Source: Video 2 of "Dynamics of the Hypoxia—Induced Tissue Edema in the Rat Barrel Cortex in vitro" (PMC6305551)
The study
The authors expose submerged 400 µm thalamocortical slices from 16–23-day-old Wistar rats to oxygen-glucose deprivation (OGD: N2 replaces O2, sucrose replaces glucose), an ischemia-like condition, and monitor the position of the tissue in the barrel cortex.

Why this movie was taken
To follow the cortical borders at low magnification. Unlabelled tissue, transmitted light (775 nm bandpass). Left: slice overview with two dotted boxes. Middle: enlargements of the boxes, "top" (meningeal border) and "bottom" (ventricular border). Blue and orange circles mark the tracked top and bottom border points; white circles appear to mark their starting positions (inferred). Right: plots of local field potential (LFP, mV) and border position (µm; top blue, bottom orange, total black), drawn in full from the first frame. Vertical lines mark OGD start, anoxic spreading depolarization (aSD, time zero) and wash (return to oxygenated, glucose-containing solution). The printed clock, in minutes from aSD, runs from -15.1 to 44.7. Scale bars 100 µm.

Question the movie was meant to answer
Do the slice borders change position during the recording, and if so when, in which direction and how far?

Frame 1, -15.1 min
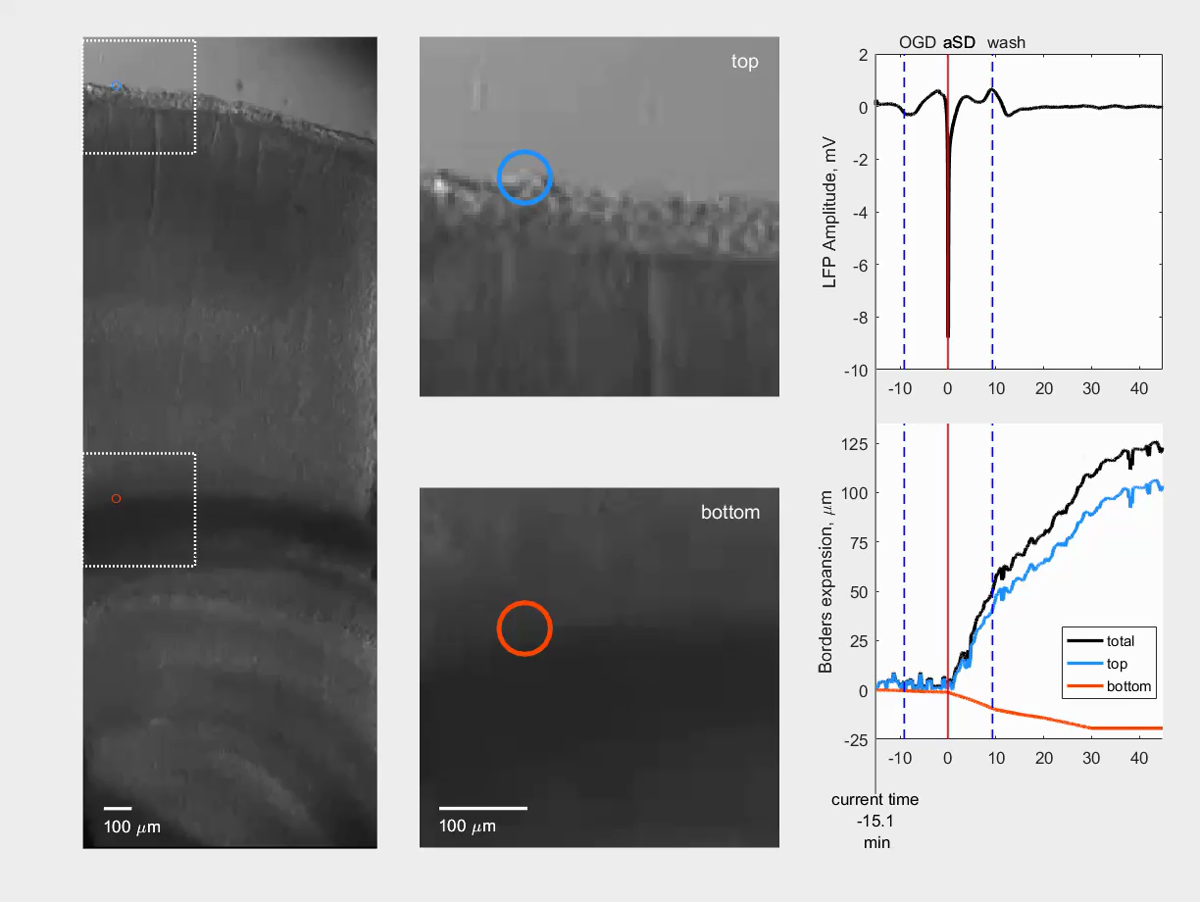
This is a living slab of rat barrel cortex, running from the meninges, a granular strip along the outer edge, through the cortical layers to a dark band that is probably white matter, where myelinated fibres scatter the transmitted light. The curved laminae beneath it are probably hippocampus. The slice has no blood flow, so neurons and glia take oxygen and glucose from the bath by diffusion. Most of the ATP they make goes to ion pumping, chiefly the Na⁺/K⁺-ATPase, which keeps Na⁺ out and K⁺ in. That pumping also sets cell volume, because it offsets the osmotic pull of impermeant anions inside the cells.

OGD will cut off ATP production. In other preparations, pump failure ends in anoxic spreading depolarization: cells depolarize together, Na⁺ and Cl⁻ enter, and water follows. The experiment asks whether such cellular swelling moves the borders of the whole tissue, which is possible because the bath can supply extra water.

For now the cortex is still supplied, about six minutes before OGD. The LFP sits near 0 mV and both tracked borders are at their starting positions. The baseline trace of the meningeal border wavers by only a few micrometres without a clear trend, so the tissue appears to be holding its volume.

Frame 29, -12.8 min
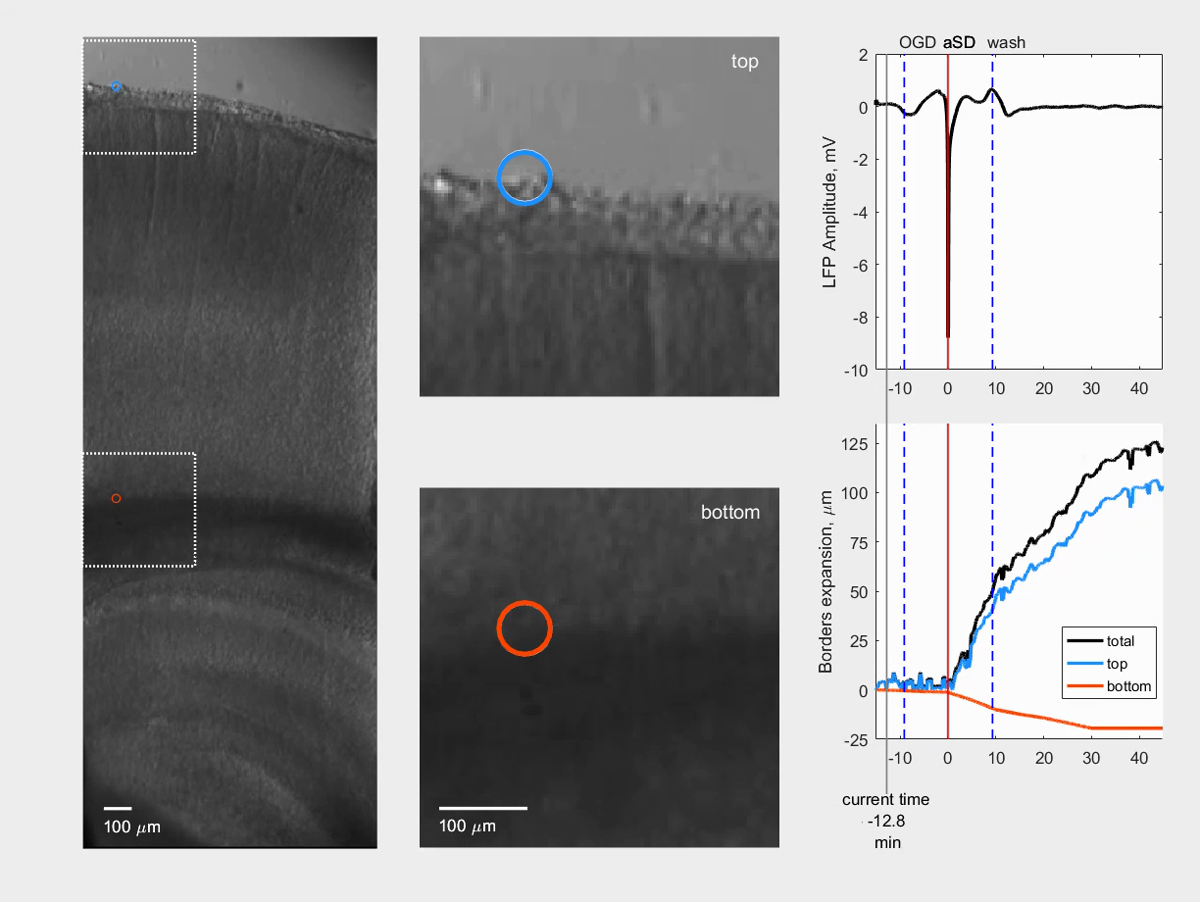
The cortex is still supplied with oxygen and glucose, about three and a half minutes before OGD, and it keeps its volume. The tracked meningeal point slips a few micrometres toward the cortex and is back at its starting position by -12.8 min. The ventricular point does not visibly move, and the LFP stays near 0 mV. A reversible shift this small, without a matching move at the other border, is probably tracking uncertainty along the granular edge or slight slice movement in the flowing bath, rather than cells taking up or losing water.

This steadiness fits ion pumping that still balances the leak of Na⁺ and Cl⁻ into neurons and glia, although the movie does not measure pumping directly. It also sets a noise level: only a border shift that exceeds a few micrometres and persists can be read as a change in tissue size. The finer texture now visible is probably image rendering, not a change in how the cells scatter light.

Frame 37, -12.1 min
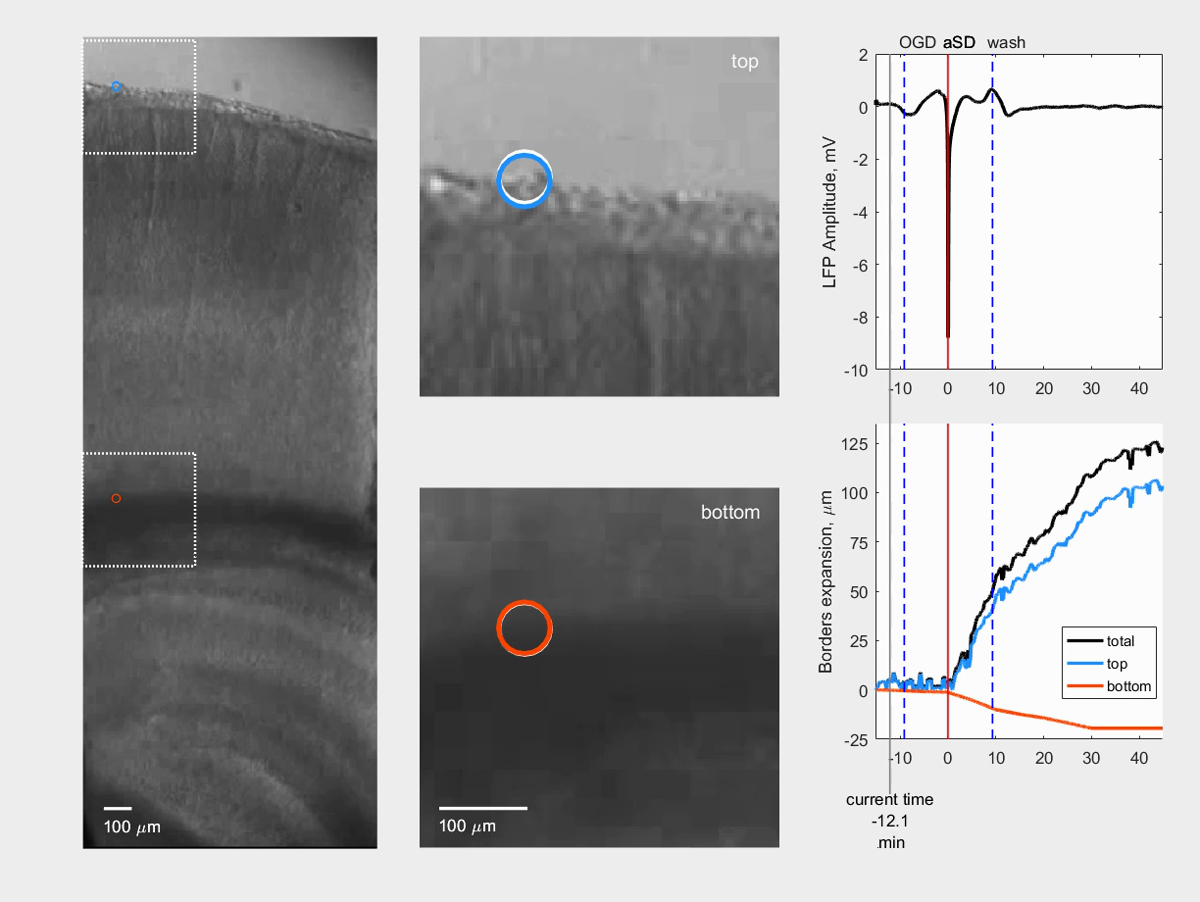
The cortex is still in oxygenated, glucose-containing solution, with about three minutes to go before OGD, and it shows no net swelling or shrinkage. The meningeal point again sits roughly 3–4 µm toward the cortex by -12.1 min, as it did earlier before returning. The ventricular point is displaced by about a micrometre at most, and the LFP remains near 0 mV. The recurrence strengthens the earlier reading that this is jitter at the granular edge rather than water moving into or out of cells.

The tissue looks slightly paler from cortex to hippocampus. In other slice studies, swollen cells scatter less light and transmit more, so paling could in principle signal swelling. Here the cell-free bath pales too and the borders hold, so illumination or rendering is the likelier cause. Neurons and glia are therefore probably still keeping their ion gradients and volume, although neither is measured directly.

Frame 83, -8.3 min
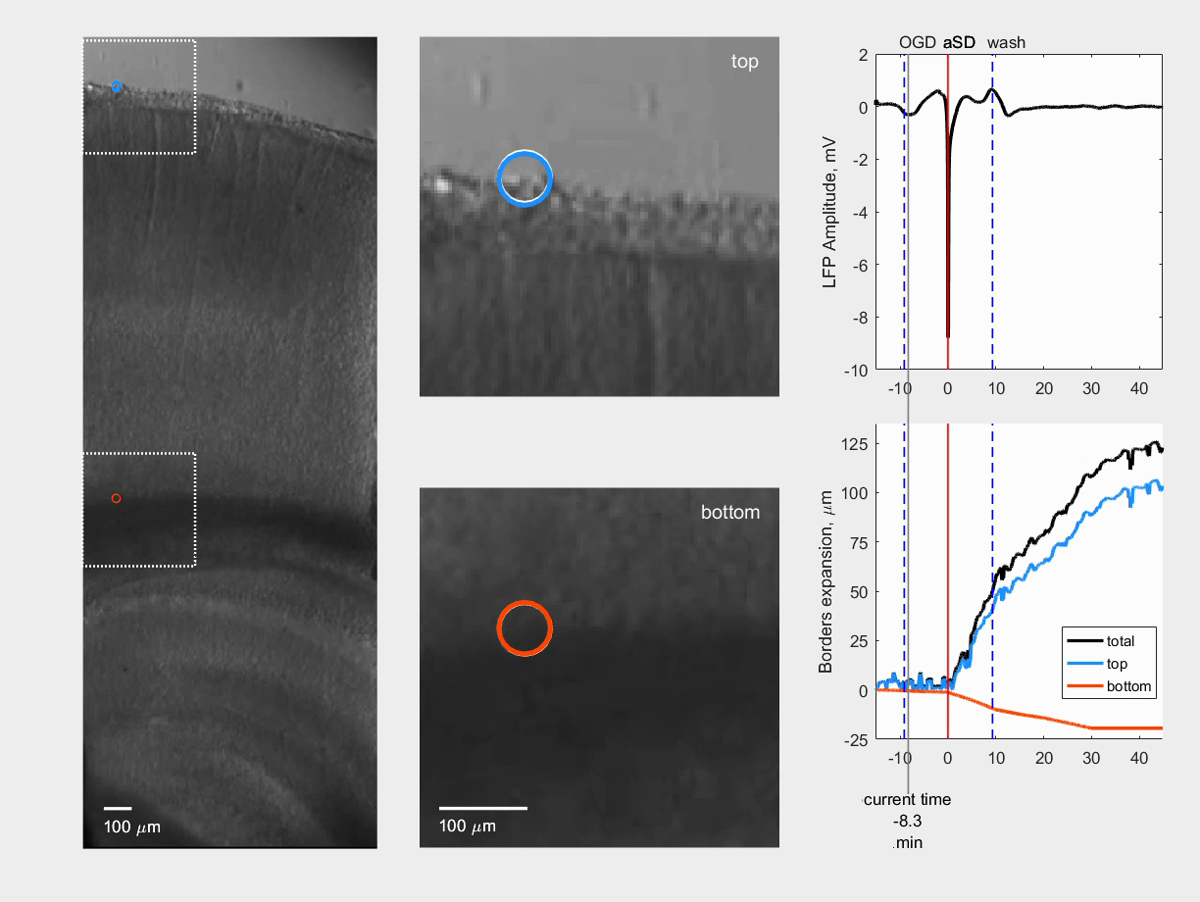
OGD has now begun, at about -9.2 min, but just under a minute in the cortex is still keeping its size. The meningeal point wavers toward the cortex by as much as 8 µm near -11.3 min, returns to its start just after the switch, and then sits a few micrometres off, while the granular strip beneath it stays within about a micrometre of its place. The wobble is therefore in the tracking, not in the tissue, and the ventricular point stays in place. Neurons and glia are probably still pumping ions: the new solution has to replace the old one in the bath and diffuse into a 400 µm slice, and residual oxygen, glucose and phosphocreatine can support ATP for a while.

The LFP sinks to about -0.3 mV, tiny beside the nearly -9 mV of the aSD. Because this decline starts before the OGD mark, it cannot be assigned confidently to energy loss, and electrode drift or the solution change is possible. The earlier paling reverses and recurs together with the bath, which supports illumination or rendering over cell swelling.

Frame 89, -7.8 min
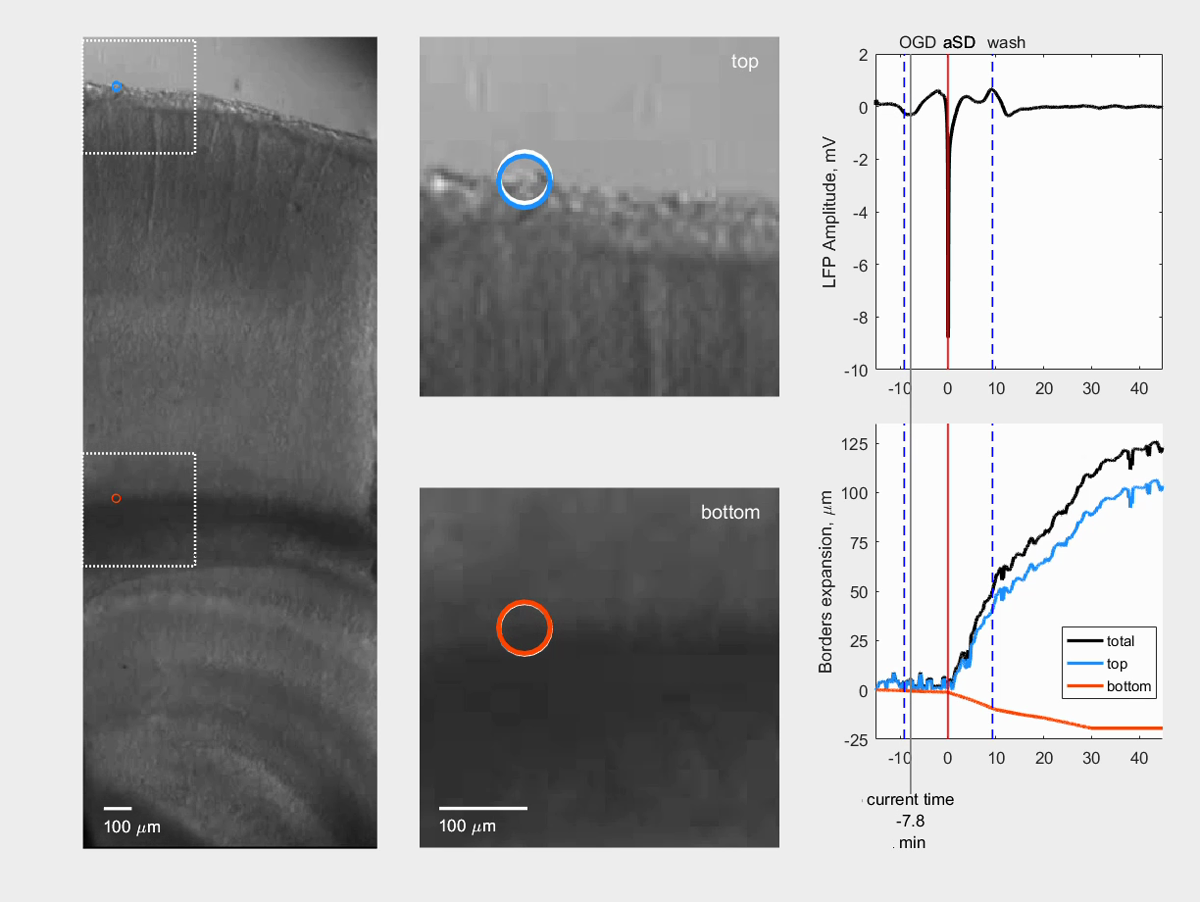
About 1.4 minutes into OGD, the cortex still shows no sustained swelling, so neurons and glia are probably holding most of their ion gradients on residual oxygen, glucose and energy reserves. The meningeal point drifts from near its start to roughly 3–4 µm toward the cortex by -7.8 min, no more than the wobble seen before OGD, and the granular edge beneath it does not clearly move. The ventricular point stays within about a micrometre of its start.

The LFP rests near -0.3 mV with no abrupt drop, so there is no sign yet of the mass depolarization that would mark collapse of the gradients. Partial ATP loss or slow K⁺ build-up outside cells could already be under way, but this movie measures neither. The plotted meningeal trace stays at or above zero even when the point lies inward, so its small positive values here should not be taken as outward expansion.

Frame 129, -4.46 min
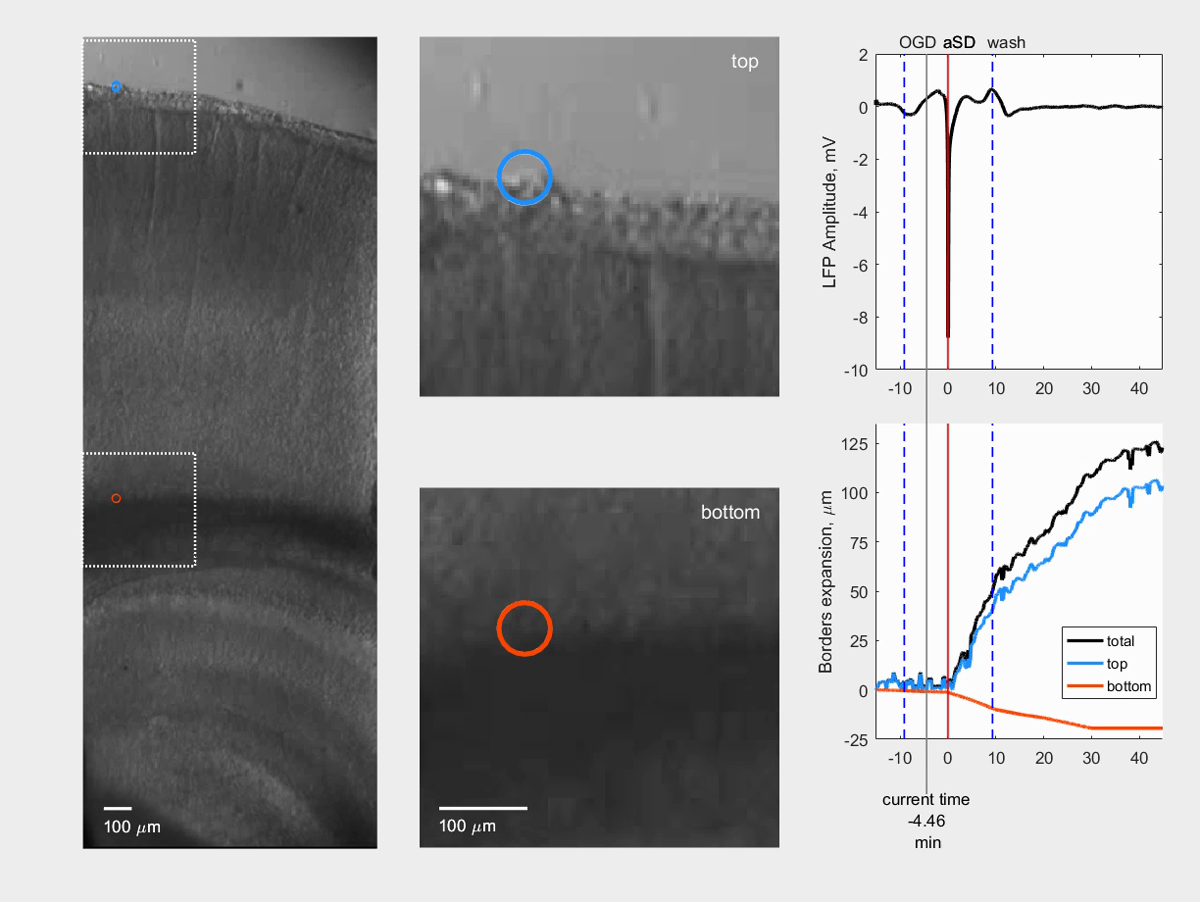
Nearly five minutes into OGD, the cortex keeps its size but becomes slightly more transparent, the first sign that its cells are responding. Measured against the bath, transmitted light begins to rise near -7.5 min and is about 1–3% higher in cortex and 3–4% in the probable hippocampus by now, in bands that follow the layers. Modest swelling of neurons or glia at the expense of extracellular space could do this without widening the slab, although so small a change could have other optical causes. The meningeal point swings from 2 µm outward to 7 µm inward and is back at its start by -4.46 min, while the granular strip stays put, so the swing is tracking jitter.

The LFP turns upward from about -0.3 mV and crosses zero near -6 min to a few tenths of a millivolt positive. That reversal argues against the earlier dip being the start of mass depolarization. In other slices, early energy loss can open K_ATP channels and release adenosine, quieting neurons before K⁺ build-up takes over. Such a shift could contribute here, but solution exchange or electrode drift could produce a signal this small and slow.

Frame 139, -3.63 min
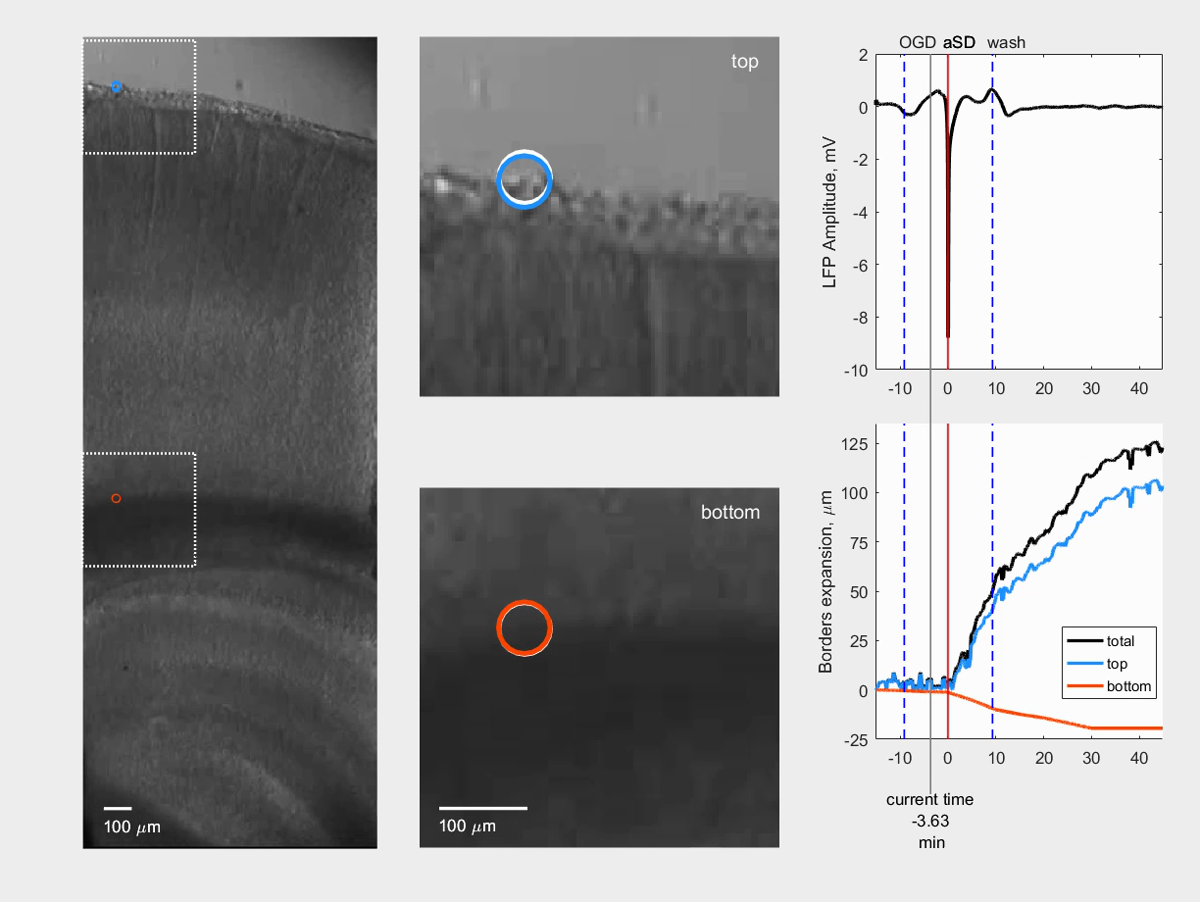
About 5.6 minutes into OGD, the cortex has still not widened, so neurons and glia are probably keeping enough of their Na⁺ and K⁺ gradients to avoid a large net uptake of salt and water. The meningeal point moves roughly 4 µm toward the cortex by -4.3 min and stays there to -3.63 min. That is the same small offset seen before OGD, it points inward, opposite to what swelling would produce, and the granular strip does not move with it. The ventricular point remains within about a micrometre of its start. Beneath a flicker shared with the bath, the tissue is still slowly gaining transparency, now about 3–4% in the middle and deep cortex and 5–6% in the probable hippocampus, so cells may already be swelling slightly into the extracellular space.

The LFP continues its slow rise to a few tenths of a millivolt positive, without the abrupt negative drop of mass depolarization. In other slices, K⁺ creeps up outside cells as pumping weakens, and the regenerative collapse comes only past a threshold. This tissue may be approaching that point, but neither K⁺ nor ATP is measured here.

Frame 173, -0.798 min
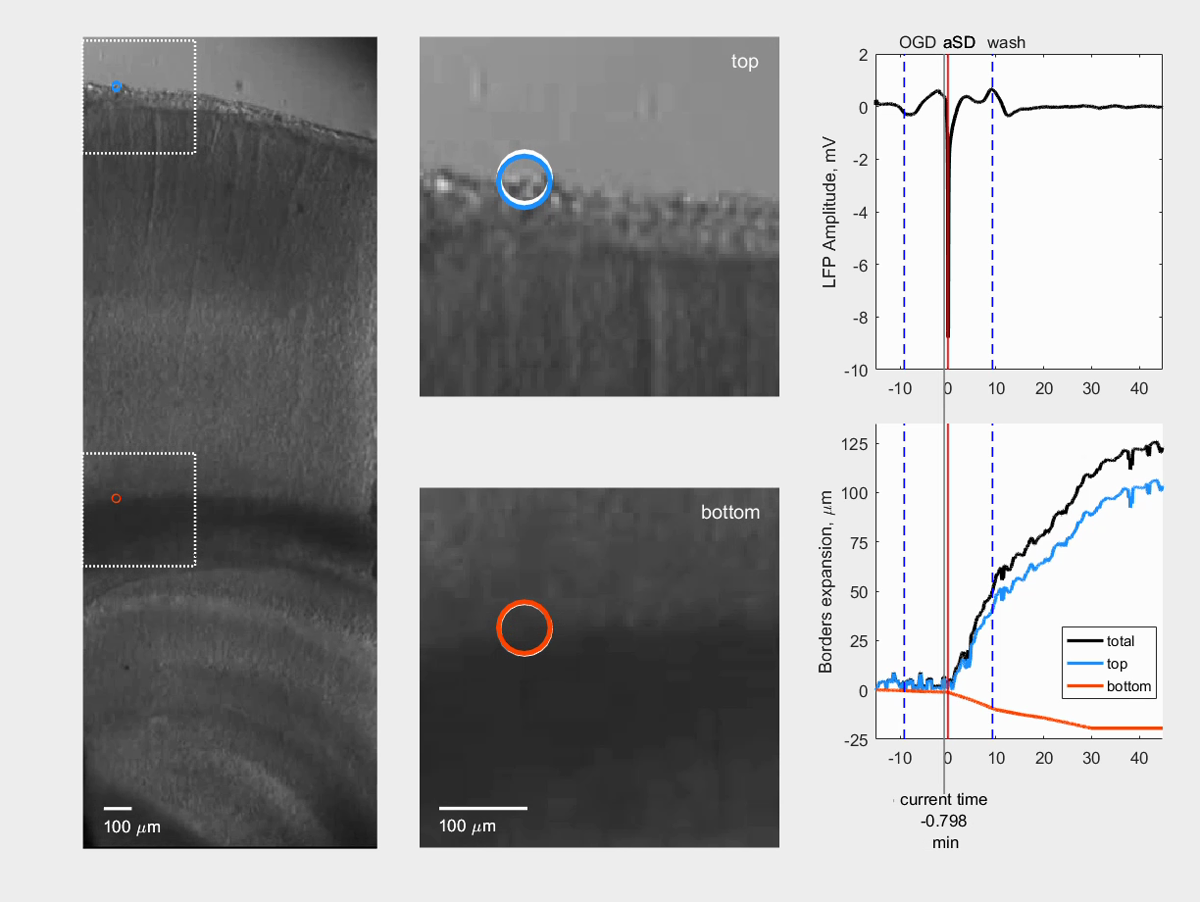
Some 8.4 minutes into OGD and under a minute before aSD, the cortex still has not measurably widened. Neurons and glia have therefore spent almost the whole period of energy deprivation without taking up enough salt and water to move the borders. The meningeal point goes back to its start by about -3.1 min, stays there until about -1.3 min, and is some 5 µm inward at -0.8 min, while the granular strip holds. The ventricular point stays within about a micrometre or so of its start. Transparency keeps creeping up, to about 5% in deep cortex and 7–8% in the deepest hippocampal bands, everywhere at once and with no front yet. Modest cell swelling that takes water from the extracellular space, leaving total tissue size unchanged, would fit.

The LFP peaks at roughly 0.6 mV near -2 min and then turns downward, still far from the nearly -9 mV of the aSD. In other slices, weakening pumps let K⁺ build up outside cells and depolarize neurons slowly until inward currents become regenerative. This downturn could mark that approach, but a shift this small cannot establish it.

